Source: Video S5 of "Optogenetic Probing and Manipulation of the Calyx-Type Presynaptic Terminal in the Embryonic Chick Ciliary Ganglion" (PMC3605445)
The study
The authors electroporate plasmids into the midbrain of chick embryos at embryonic day 2, so that the neurons innervating the ciliary ganglion carry the transgenes, and then image or stimulate their large calyx-type presynaptic terminals in the isolated ganglion.

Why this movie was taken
It tests R-GECO1, a red fluorescent calcium sensor (brighter when calcium rises), in a calyx-type presynaptic terminal at about embryonic day 14. The plasmid mix also encoded the light-gated channel ChRFR-EGFP, but here the stimulus is a single electrical stimulation of the oculomotor nerve. Single panel, confocal, R-GECO1 fluorescence shown in pseudocolour, with no colour scale given. The caption says it plays in real time; the frame interval, stimulus time and scale are not stated for the movie. The related still images were sampled at 7.62 frames per second, but whether this applies here is unsure. Many frames are duplicates.

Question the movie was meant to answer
Does R-GECO1 fluorescence in the presynaptic terminal change with a single nerve stimulation, and if so when, where and for how long?

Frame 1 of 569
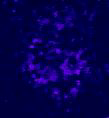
The calyx is a single large terminal with which an oculomotor preganglionic axon wraps a ciliary neuron, covering much of its cell body. In such terminals, an action potential arriving down the nerve opens voltage-gated calcium channels for a millisecond or so; calcium rushing in triggers acetylcholine release, then is buffered and pumped out. R-GECO1, a calmodulin-based sensor carried by the presynaptic neuron, brightens when it binds that calcium. Because the sensor binds and releases calcium slowly compared with the channel opening, it should report a smoothed, prolonged version of the entry. One shock to the oculomotor nerve therefore asks whether the calcium from one impulse is enough to be seen, and whether it rises throughout the terminal.

The terminal appears to be at rest, with R-GECO1 dim and patchy, as expected if channels are shut and extrusion holds calcium low. The faint patches form a broken, roughly rounded territory with darker gaps, probably lobes of the calyx around the unlabelled ciliary neuron, cut by the optical section. Brighter patches need not mean higher calcium, since they could simply hold more sensor or thicker cytoplasm, and compression blocks blur the finest structure. One frame cannot exclude earlier activity, so this is a provisional baseline.

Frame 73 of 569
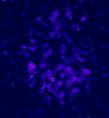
The terminal is still at rest. R-GECO1 averaged over the whole calyx stays flat, varying by only about 7% of its resting level from frame to frame, with no sustained or synchronous rise of the kind a nerve impulse should produce by opening calcium channels across the terminal. Individual patches brighten and fade from sample to sample, which is better explained by the few photons the sensor gives off at low calcium than by local calcium entry, though small spontaneous events cannot be ruled out.

Taken over the whole interval, the flicker averages out to a fixed anatomy. The calyx shows a thin curved lower rim, a brighter spot on one flank, a lobe inside the opposite side of the lower bowl, and a cap only about two-thirds as bright as the bowl; a faint process leaves the flank beside that lobe and may be the axon. This resting pattern probably shows where sensor-filled presynaptic cytoplasm is thickest around the unlabelled ciliary neuron, so the fuller lower part is real even though single-frame patches are not. The steady average suggests that resting leak and extrusion are balanced, giving a firm baseline for judging the response to the shock.

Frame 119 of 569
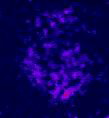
Calcium has very probably just begun to rise in the calyx. R-GECO1 kept its resting flicker until the frame before this one, then brightened abruptly in the lower terminal, along both flanks and, more weakly, in the cap. The whole-terminal signal jumped by about ten times its usual frame-to-frame variation, and separate regions gained together while the surroundings stayed dark, which argues against photon noise or a change in illumination.

This pattern is what a nerve impulse would produce: it would invade the whole terminal within milliseconds, opening calcium channels almost simultaneously. Cap, flanks and lower bowl all leave rest in the same sample, so no wave is seen crossing the calyx, though the sampling is probably too slow to show one. The strongest signal, at the lower edge, could mean more calcium entry there, but that edge was already the brighter part at rest, so thicker cytoplasm with more sensor is enough to explain it. The shock is unmarked, so linking this rise to the stimulus remains provisional.

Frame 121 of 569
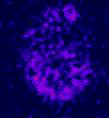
The calcium response continues to build: the whole calyx brightens further in each of the two samples after the first jump, as a true rise should and flicker should not. R-GECO1 signal now fills more of both flanks and the lower margin. The cap, which left rest in the same sample as the bowl, keeps climbing with it and includes a compact rounded lobe that could be a piece of the same calyx, its incoming axon or a neighbouring ending.

Calcium entry from one impulse would probably be over within milliseconds, so the continuing gain may reflect R-GECO1 still binding calcium as it spreads through the cytoplasm. Calcium release from stores, longer channel opening or repeated firing could also feed it, and without a stimulus mark these cannot be excluded.

The brightest spots change place between samples, so they should not be read as sites of stronger entry. The broader pattern, a brighter margin around a patchy, dimmer centre, fits a cup of presynaptic cytoplasm around the unlabelled ciliary neuron.

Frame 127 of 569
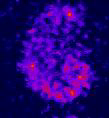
Calcium-bound R-GECO1 is still accumulating across the calyx. The signal climbs over several successive samples, reaching about three-quarters of an eventual steady level if the slowing curve simply flattens, while the surroundings stay mostly dark. That confinement argues for calcium rising inside the labelled terminal rather than brighter illumination. All regions climb together with no travelling front, as expected if an impulse had already invaded the whole calyx. The lower margin and flanks gain most in brightness, but relative to their own resting signal the cap and bowl both stand at about fourfold, so on this uncalibrated scale the cap is not responding more weakly. The gradual climb may reflect slow sensor binding, although further impulses or calcium release from internal stores could prolong it.

As contrast improves, the anatomy emerges: the lower margin became a nearly continuous curved band joined to both flanks, with a cap above and a dimmer interior. This strengthens the case for a presynaptic cup around the unlabelled ciliary neuron. The compact upper lobe I singled out earlier has merged into that cap, so it is more likely part of the calyx than a separate ending. The hottest spots still shift between samples, so they do not mark entry sites, and no decline has begun.

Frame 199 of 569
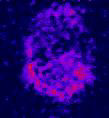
The calyx has passed the peak of its calcium response and is now recovering. R-GECO1 kept brightening until about frame 134, held a broad plateau with its maximum near frames 141–154, and by frame 176 had begun a clear fade through the cap, flanks and lower bowl. About 70% of the peak rise remains now. The climb to the plateau took about 16 frames, so the fall is clearly slower than the rise. Bleaching is an unlikely main cause, because the resting signal had been steady under the same imaging.

One rise to a single peak, with no second step, fits one brief calcium entry better than widely spaced repeated firing; a rapid burst could still hide in the smooth climb. Buffers, pumps and exchangers are probably now clearing the calcium, while R-GECO1, itself a calcium buffer, may slow the recovery it reports.

The lower interior also filled in at the peak, leaving the darkest gap beneath the cap. My "dim centre" was therefore too simple: part of the calyx probably spreads over the neuron's surface in this section, although out-of-focus light could contribute.

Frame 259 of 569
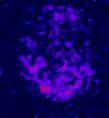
The calyx is still clearing calcium, and R-GECO1 is falling back toward rest without any second rise. The signal roughly halves in this interval, from about 70% to about 36% of its peak rise: the cap and upper flanks have broken into faint, shifting patches, while the lower bowl is dimmer but still clearly elevated. The decline has already lasted several times longer than the climb, and nothing re-brightens the whole terminal, which further supports one brief calcium entry.

The upper calyx is also recovering faster in proportion, not only starting dimmer. The cap keeps about 31% of its own peak rise and the bowl about 39%. Thinner cytoplasm, with more membrane for pumps and exchangers relative to its volume, could explain this, but that is a guess, and the uncalibrated display scale could distort the size of the difference.

Sensor unloading alone is unlikely to set this pace. Purified R-GECO1 loses half its signal in about 120 ms when calcium is removed (PMC3586699), so a halving over some 60 frames would need frames only about 2 ms apart. Lingering calcium, returned from buffers, stores or mitochondria and slowly extruded, is the better reading, although mitochondrial involvement is untested here. Synchronous transmitter release probably ended long before this tail.

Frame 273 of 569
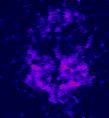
The calyx is in the tail of its calcium response. R-GECO1 averages about a third of its peak rise over these samples and falls only slightly, an amount barely distinguishable from flicker but just what a continuing smooth decline should give in so short a time. Signal remains raised throughout the lower bowl and lower flanks, while the bright spots there jump from place to place and no brightening spreads across the whole terminal. The dip in the region beneath the cap is no larger than the flicker between neighbouring samples, so it is not evidence of faster local clearance in this interval.

The decline slows as expected when free calcium approaches rest: pumps and exchangers have less to remove, and calcium leaving buffers partly replaces what they export. The cap has not yet returned to rest, since it stays clearly above its level before the response even as it fills in and thins out between samples.

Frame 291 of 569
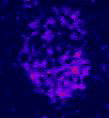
The calyx is still slowly clearing calcium, with no second calcium entry. R-GECO1 averages about 30% of its peak rise here, against about a third in the previous interval, a loss small enough to be hidden by flicker from one sample to the next. Its brightest spots move between the two sides and the lower margin, and the small gap inside the bowl opens and fills just as freely, so neither marks a site of calcium entry or clearance. The cap also flickers without a clear trend.

What does persist is the weaker signal beneath the cap, against a fuller bowl. The bowl was already the brighter part before the response, so this lasting difference probably reflects mainly how much sensor-filled presynaptic cytoplasm lies in the section, with somewhat slower recovery in the bowl adding to it. Slow extrusion and calcium returning from buffers could sustain this tail.

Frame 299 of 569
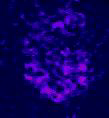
The calyx keeps recovering slowly: R-GECO1 averages about a quarter of its peak rise over these few samples, lower than in the previous interval, although no trend can be resolved from one sample to the next. Signal in the lower bowl dips, partly recovers and dips again, so the slightly emptier interior now is not evidence of calcium being cleared there in particular. No brightening spreads through the whole terminal, so there is still no sign of a second impulse.

The curved lower margin keeps reappearing while the interior fills and empties, and the region beneath the cap stays weaker. That persistence, already present at rest, fits a thicker rim of presynaptic cytoplasm around the ciliary neuron better than lasting local calcium hotspots.

Residual calcium is probably being removed only a little faster than buffers give it back. This short stretch cannot show when the terminal will reach rest.

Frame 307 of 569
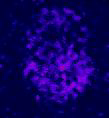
The calyx remains in the tail of its calcium response, at about a quarter of the peak rise, with no measurable recovery or new calcium entry over these few samples. R-GECO1 is still stronger in the lower bowl and flanks than in the cap. The lower margin briefly sharpened into a continuous curve, then broke up as signal spread through the bowl's interior. Because these gains and losses alternate, they do not show calcium moving inward from the rim. On average the margin stays the brighter part, as it was at rest, which supports a thicker edge of presynaptic cytoplasm.

At other synapses, calcium lingering after bursts of impulses can enhance release to the next one (PMC4212674). Whether that applies here after a single shock is a guess, and the fluorescence cannot be converted to a calcium concentration without calibration.

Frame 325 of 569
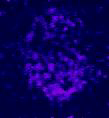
The calyx is moving closer to rest. Beneath the flicker, R-GECO1 falls across this interval from roughly a quarter to roughly a fifth of its peak rise, and both cap and bowl take part. In the current frame the lower bowl lacks the brightest spots seen in the preceding samples, and the bowl's interior and one flank look thinner, in keeping with that trend. This is what continued calcium extrusion would produce. No terminal-wide brightening occurs, so there is still no sign of a second calcium entry.

In the last two samples the lower margin outlasts the interior as a curved band, as expected from a thicker presynaptic rim around the ciliary neuron. As signal falls, the thickest cytoplasm should stay visible longest, so this need not mean slower clearance at the rim.

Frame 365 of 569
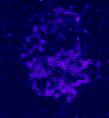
The calyx continues to recover slowly, with no second calcium entry. Averaged over the terminal, R-GECO1 declines from about a fifth to about a seventh of its peak rise, although single samples hide this. The lower bowl produces bright spots on one flank and near the lower margin, then loses them within a sample or so. Their brevity fits photon noise better than local calcium entry, which would probably leave a longer trace, as the response itself did.

The lower margin breaks up in the current frame while the bowl's interior stays filled, but averaged over the interval the margin remains the brighter part. The bowl's advantage over the sparse cap also lasts. It was present before the response, so it probably reflects more sensor-filled presynaptic cytoplasm there and does not by itself prove residual calcium. The evidence for residual calcium is instead that the whole terminal stays clearly above its earlier resting level in every frame and is still falling.

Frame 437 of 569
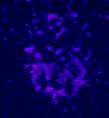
The calyx is approaching its resting calcium level but has not reached it. R-GECO1 loses about half of what remained over this interval, falling from roughly 14% to 7% of its peak rise, and every sample stays above the highest seen before the response. The lower bowl and its margin looked somewhat fuller for two samples soon after the last note. The cap stayed sparse and patchy throughout, so that brief gain was not the terminal-wide, sustained climb that followed the presumed shock, and I would not call it a second calcium entry.

The steady thinning fits the end of recovery, as pumps and exchangers remove the last of the calcium returned by buffers. Slow bleaching is unlikely to contribute much, because the signal was flat at rest and has not fallen below that level.

The bowl remains fuller than the cap, as it was before the response, probably because more sensor-filled cytoplasm lies there.

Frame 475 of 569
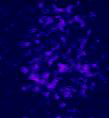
The calyx is close to its resting calcium level, but a small excess remains. R-GECO1 averages about 6% of its peak rise, roughly a quarter above its level before the response, and most samples still exceed the highest resting one. By eye the terminal looks as it did at rest: signal in the lower bowl has broken into separate patches that change position from sample to sample. The lower margin formed a short curved band midway through the interval, then lost it again, and no gain spread through the whole terminal, so there is no sign of another impulse.

The remaining excess lies mainly in the lower bowl, with about 8% of its own peak rise left against about 2% in the cap, which is essentially back at rest. The cap happens to be fuller in the current frame, but its average over the interval is low.

At rest, extrusion should simply match leak. The last of the calcium, or a slight change of focus, could account for the excess, so the exact end of recovery cannot be fixed.

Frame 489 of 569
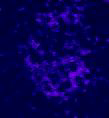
The calyx stays close to its resting calcium level, with no new calcium entry. R-GECO1 averages about 5% of its peak rise, only marginally lower than in the previous interval, so the terminal is changing very little but still sits slightly above where it began. Its brightest patches move between the two flanks and the lower margin, and none spreads or persists as the response did.

The near-equality of cap and bowl in the last note did not last: the lower bowl is fuller in every sample on average, and its margin repeatedly reappears as a curved edge, though in changing pieces. Most of this difference was there before the response, so it mainly reflects where sensor-filled presynaptic cytoplasm lies around the ciliary neuron. A small residue of calcium-bound sensor in the bowl probably adds to it.

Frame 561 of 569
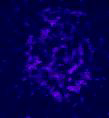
The calyx stays near its resting calcium level as the movie nears its end, with no second terminal-wide response. R-GECO1 averages about 4% of its peak rise, still slightly above where it began, and the lower bowl edges down while the cap fluctuates without a trend. The lower margin brightens, then weakens by the current frame, without the cap joining in, so this does not resemble the earlier response.

Through the flicker, the same features recur: the curved lower margin, a spot on one flank and a lobe inside the bowl, all matching the resting pattern before the response. Thicker pockets of sensor-filled presynaptic cytoplasm are therefore the likeliest reason, rather than local calcium rises.

Overall, the movie shows one rise throughout the labelled calyx, starting at frame 119, reaching a broad peak around frames 141–154 and fading over a much longer tail that halves about every 70 frames. That fits one brief calcium entry after the nerve shock, followed by buffering and slow extrusion. The unmarked shock leaves the latency unknown.

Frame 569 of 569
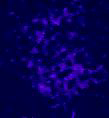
The calyx ends the movie near its resting calcium level, with no new calcium entry over these last few samples. R-GECO1 briefly brightens in one sample, along the curved lower margin and in a patch inside the bowl, but the gain is gone by the next and the whole-terminal signal does not rise with it. After a real entry, the signal should have kept climbing for several samples and faded over many more, as it did from frame 119, so photon noise is the likelier cause. The brightest part of the margin changes sides from sample to sample for the same reason; the margin itself still averages brighter than the interior.

The last samples average about 15% above the resting fluorescence, or roughly 4% of the peak rise. Recovery is therefore nearly but perhaps not wholly complete, although a slight change of focus would look similar.

The terminal's return to a dim, flickering state shows that its clearance machinery coped with the calcium load. A single trial cannot show how reliably one impulse evokes this response.

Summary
The calyx is a large presynaptic cup that an oculomotor axon forms around a ciliary neuron. An impulse in such a terminal briefly opens calcium channels; the calcium triggers transmitter release, then is buffered and pumped out. R-GECO1 reports this through calcium binding and release.

The terminal was at rest through frame 118, with dim, flickering but steady sensor signal. At frame 119 the cap, flanks and lower bowl all brightened in the same sample, while the surroundings stayed mostly dark. The response reached 95% of its peak by about frame 134 and was broadest and brightest around frames 141–154. It then fell smoothly, halving about every 70 frames: half remained near frame 231 and a tenth near frame 392. By frames 437–475 only about 6% was left, mainly in the bowl, and a slight excess persisted at frame 569. There was no second terminal-wide rise.

One brief calcium entry, followed by buffering and slow extrusion, is the likeliest explanation. The frame interval is unknown, so durations in seconds cannot be given; at the 7.62 frames per second of the related stills, the decay constant of about 98 frames would be about 13 s.

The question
Partly. R-GECO1 clearly rises once: compare frame 1 with frames 119–151. At its peak the signal is about five times its resting level on the uncalibrated pseudocolour scale. The bowl and flanks are brightest, but in proportion to their resting signal the cap rises as much as the bowl, and no travelling front is seen. The climb takes about 16 frames to near-peak, and the fall several hundred. The upper calyx recovers somewhat faster than the bowl. Bleaching does not explain the decay, since resting signal was steady beforehand and the fall never passes below it.

The movie does not mark the shock, so the link to nerve stimulation rests on the caption and the latency is unknown. Without a scale, unstimulated control or repeat trial, it cannot give true duration, calcium amplitude or reliability.

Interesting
The tail outlasts the sensor. Purified R-GECO1 loses half its signal in about 120 ms (PMC3586699), and about 300 ms was measured in mouse visual cortex (PMC4846379). For unloading alone to explain a 70-frame half-time, frames would have to be only about 2–4 ms apart, so I am fairly confident that lingering calcium contributes. The sensor, as an added buffer, may itself prolong it. The climb over 16 or so frames could reflect sensor binding, store release or extra impulses. A fast, low-affinity calcium dye, electrical recording and store blockers such as ryanodine would separate these.

The bowl outshines the cap already at rest, so this is mostly sensor-filled cytoplasm rather than stronger calcium entry. The upper calyx's faster recovery remains when equally bright regions are compared; thinner cytoplasm with more extruding membrane per volume is a guess. The gap beneath the cap responds less even in proportion (about fourfold), perhaps because stray light fills it. A calcium-insensitive marker and ΔF/F mapping through several focal planes would test these ideas.

Two faint structures lie just outside the calyx throughout: a process leaving one flank of the bowl and a small patch beyond its base. Both are too constant to be noise. The process could be the axon, which in the same study's three-dimensional reconstruction (Video S1) reaches a calyx as a thin process splitting into short prongs; the patch could be another labelled fibre. Both brighten somewhat during the response, though blur from the calyx could contribute. A wider field with an axonal marker would show whether they are connected.

